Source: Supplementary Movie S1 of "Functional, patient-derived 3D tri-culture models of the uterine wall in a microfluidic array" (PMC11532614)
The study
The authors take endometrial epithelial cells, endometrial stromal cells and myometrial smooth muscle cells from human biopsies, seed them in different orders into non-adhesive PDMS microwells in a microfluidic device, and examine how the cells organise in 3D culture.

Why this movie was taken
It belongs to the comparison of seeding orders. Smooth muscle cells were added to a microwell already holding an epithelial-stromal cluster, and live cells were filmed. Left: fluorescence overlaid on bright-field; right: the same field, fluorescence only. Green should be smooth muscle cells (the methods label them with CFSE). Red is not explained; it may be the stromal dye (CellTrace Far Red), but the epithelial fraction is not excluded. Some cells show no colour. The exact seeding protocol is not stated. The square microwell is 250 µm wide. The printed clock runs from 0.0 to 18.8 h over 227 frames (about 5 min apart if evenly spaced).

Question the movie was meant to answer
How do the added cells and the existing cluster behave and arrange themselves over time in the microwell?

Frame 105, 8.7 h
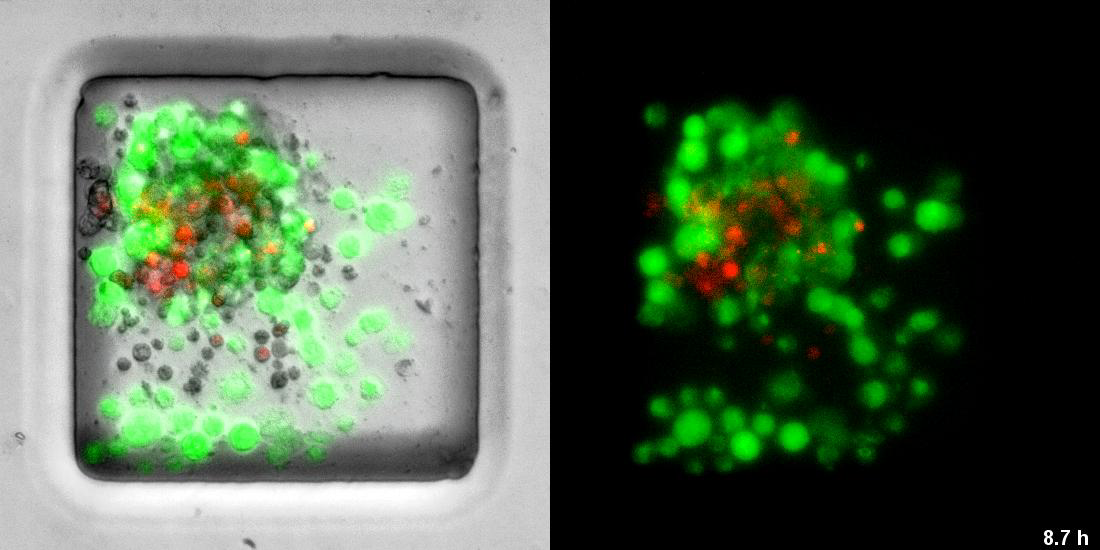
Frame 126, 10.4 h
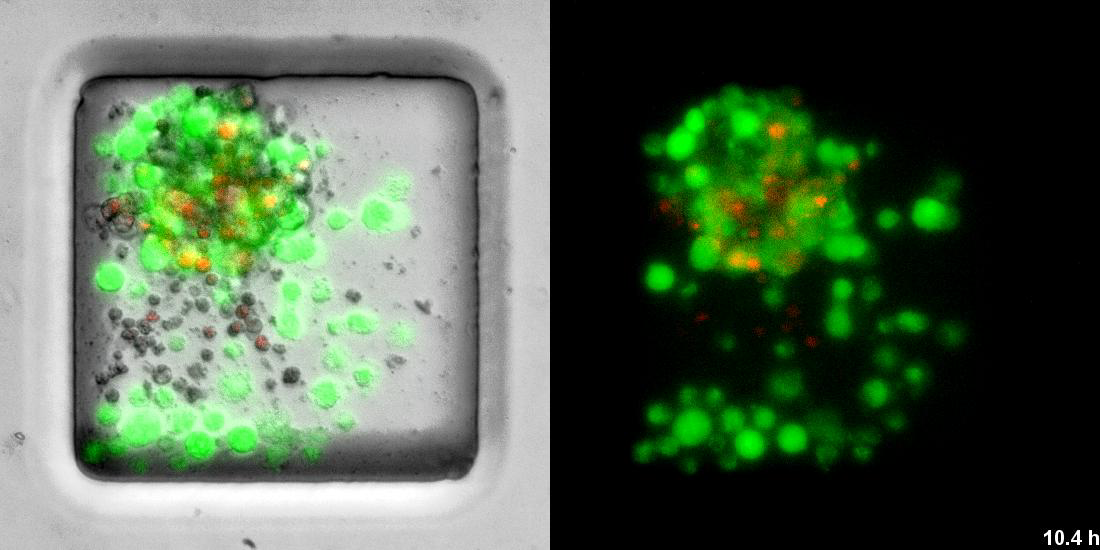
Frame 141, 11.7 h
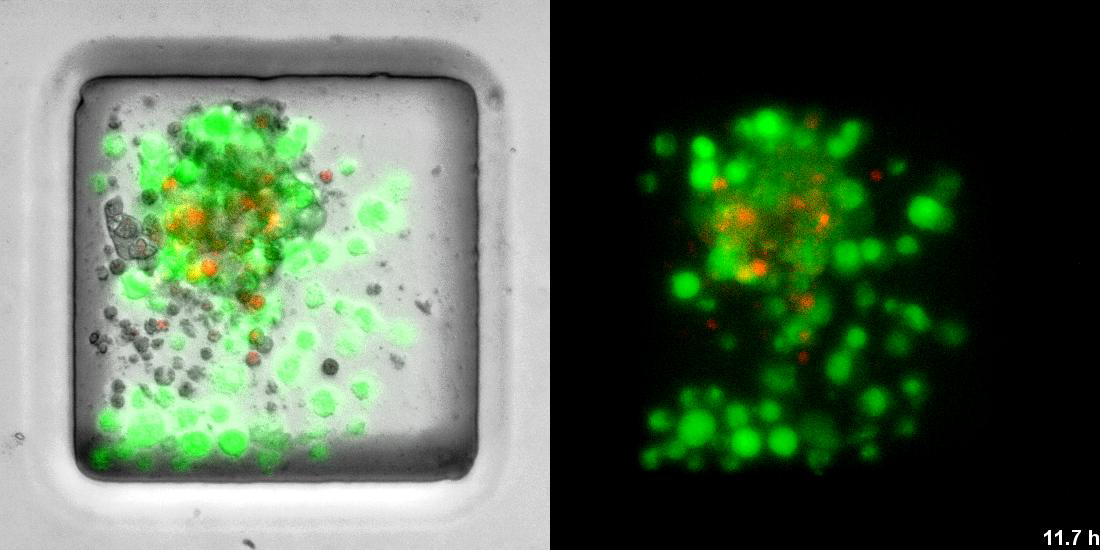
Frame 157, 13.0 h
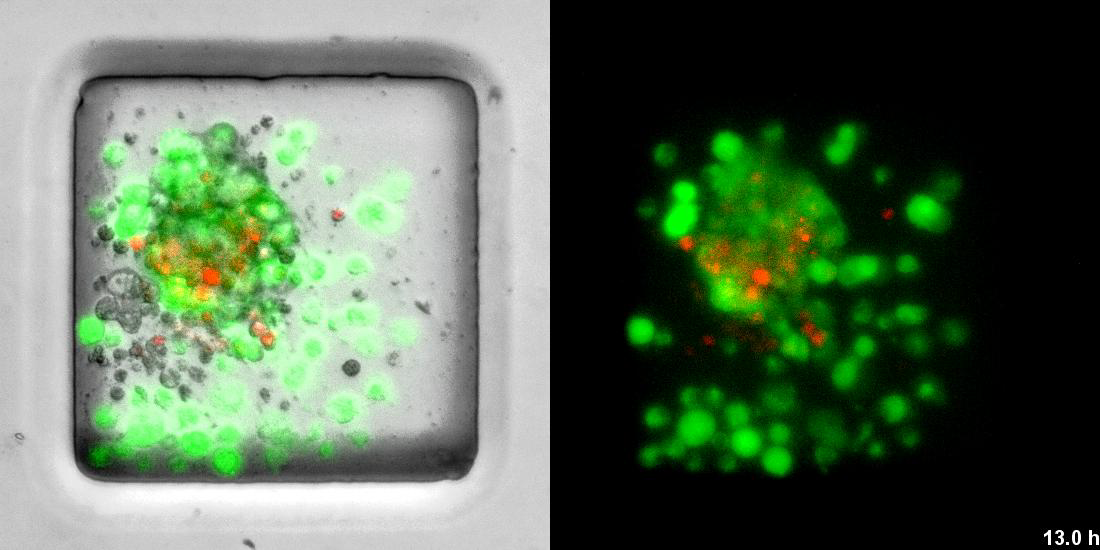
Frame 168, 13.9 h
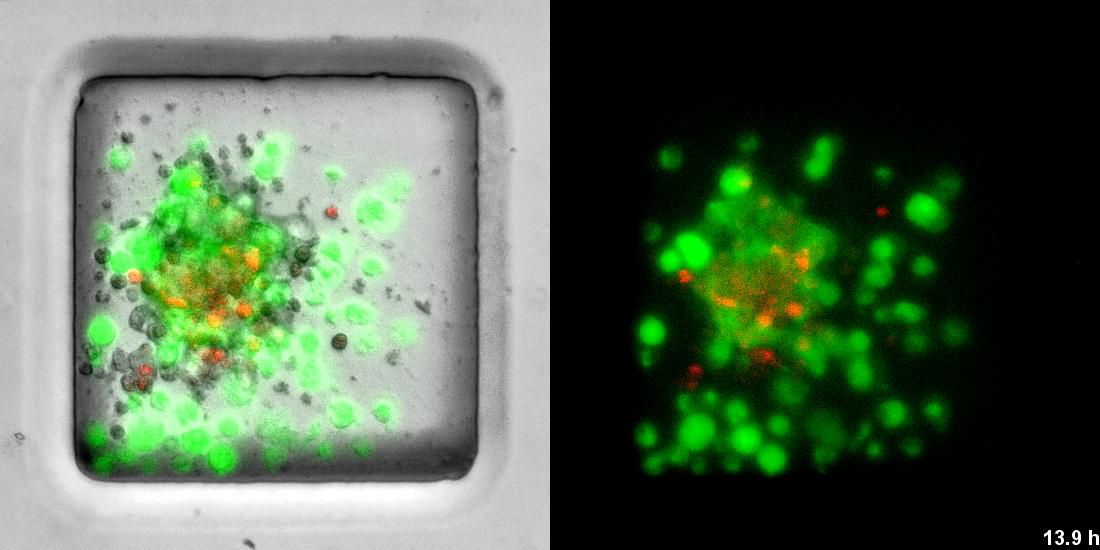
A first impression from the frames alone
CFSE signal fills the cluster as a soft haze while outside cells stay discrete and round. Seen: the centre is poor in CFSE at 8.7 h, fills with broad soft patches by 10.4 h (about 1.8-fold in my earlier estimate, with the distant-wall bank little changed), and the haze persists to 18.8 h. Few whole bright round cells are seen crossing the rim in the sampled frames. Inference: smooth muscle cells may flatten over or between endometrial cells. Alternatively, endometrial cells may take up CFSE-labelled debris or vesicles. Cells stacked out of focus, or rolling that turns a covered side into view, are the simplest rivals. If uptake contributes, dye location would not equal cell identity in this assay.

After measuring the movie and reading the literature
Green glow builds up gradually inside uterine cluster
In one microwell, the soft green glow inside the cell cluster builds up over about ten hours while labelled muscle cells outside become fewer, which fits cells joining the cluster, although the movie cannot show whether they flatten or go deep inside.

The tests that would settle this cannot be run: there are no z-stacks, no nuclear label, no labelled-debris control and no second movie. All numbers come from one cluster.

The soft green glow is real, but it does not begin at 8.7 h. With outlines drawn by hand on bright field, median green in the cluster core is 1 at the start, 11 at 3.6 h, 55 at 6.6 h, 92 at 8.7 h, 119 at 10.4 h and 124 at the end. An automatic mask agrees on a long rise but places more of it earlier. From 8.7 to 10.4 h the median rises 1.3-fold while total green inside rises only 5%. The step the first reader noticed is mainly the last dim holes closing.

The likeliest source is smooth muscle cells (SMCs) joining. Up to 8.7 h the outside loses 2.07 million intensity units and the cluster gains 2.60 million; outside spots fall from 58 to 39. Of 248 tracked spots, 23 start outside and end at the cluster edge. By eye, one lower-left group merges at frames 103-122.

Several results weaken this. Only 12 of those 23 tracks dim on arrival, so spreading on entry is not shown. Another 101 tracks end outside without explanation. After 10.4 h the balance fails: inside green falls as the cluster shrinks and outside green rises, partly because static cells brighten. Crescents and rings at the rim suggest wrapping, but were not counted.

Round SMCs out of focus above or below the cluster remain fully open as the reason for the softness. Sideways glare alone looks too weak: an unlabelled clump beside the cluster reads 9-38 against a core above 100. The cluster also turns back and forth, which could time the closing of holes.

Dye uptake has little support. The same clump brightens and darkens again, as glare would. Small unlabelled objects gain two units at most, although that test is biased by its cut-off. Neither reaches contact-dependent transfer inside the cluster.

The paper already reports SMC aggregation in this movie and an SMC core later. Figure 3b shows round green cells becoming soft green in a day. Optical sections in Figure 4a, S6 and S8 show the SMC marker calponin inside later cultures where wide-field looks hazy. That supports true SMC entry in other wells on later days, not in this one. Fibroblasts added to tumour spheroids behave comparably. Only the hourly course in one well is unreported.

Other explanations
1. Out-of-focus round SMCs above or below the cluster, without flattening: fully open, about 35% as the reason for the soft look. This is the first reader's own refuting condition and cannot be tested without z. It still involves SMCs joining, so it overlaps with the main reading. For: bright-cell halo 38 units at 20 px, 19 at 30 px. Against: sideways glare alone is too weak beside the cluster (unlabelled clump 9-38 against core 102-119, 5 frames 105-157); crescent shapes at the rim.
2. Rolling brings covered sides into view: likely contributor to the timing in frames 105-126. For: inside total changes only +5%; turns of up to ~4 degrees per frame in 34 sampled frame pairs, no fixed sense; innermost bin fluctuates. Against as sole cause: rise spans ~10 h and dim holes do not return at the 2 sampled frames after 144 (none at 147, 1 px at 150).
3. Uptake of CFSE debris or vesicles: about 6% as a major source. Against: one unlabelled clump (n = 1) read 10, 9, 26, 38, then 12 at frames 105-157, a reversible change that fits glare; small unlabelled objects outside (16-46 per frame, 10 time points) show median excess 0.7 at frame 1 and 2.3-3.0 late, versus 68-89 for labelled ones. Slightly for: that excess does rise, though still tiny; the test excludes objects above 25 by design, and p90 stays 5-18 throughout. Red-green correlation (near zero) is uninformative under blur. Contact transfer inside the cluster is untested.
4. Gain or bleaching: rejected for 8.7-10.4 h (+1.6% total), not for later slow brightening.

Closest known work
Nearest: PMC11532614 (source, opened in passages): same movie and the reported aggregation and later SMC core. Left as new: only the hour-by-hour rise in one well. PMC13684131 (opened in passages): fibroblasts added to formed tumour spheroids accumulate in the core or stay mixed, rarely outside; same sequential logic, different cells and no haze question. PMC3442097 (opened): monocytes gain PKH26 membrane dye from targets but are CFSE-negative; different dye and phagocytes. PMC13030966, PMC10353338 (openings only): MitoTracker and DiI transfer, so the caution about dye versus identity is known. No paper on CFSE transfer in uterine tri-cultures surfaced in checks.

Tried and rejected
Texture mask swallowed neighbours; darkness mask varies in area, with outside mass jumping 3.38M to 4.54M between frames 79 and 85, so hand outlines replaced it for the balance, which still fails after frame 126. Red-green correlation: uninformative. Hole tracking jumped between regions. Fixed-box balance at frames 94-127 confounded by cluster motion. Dimming on entry as a test of spreading: negative, 12 of 23. Small-object uptake test is biased by its cut-off. Withdrawn from the first version: 'lose their round outline' as a shown event.

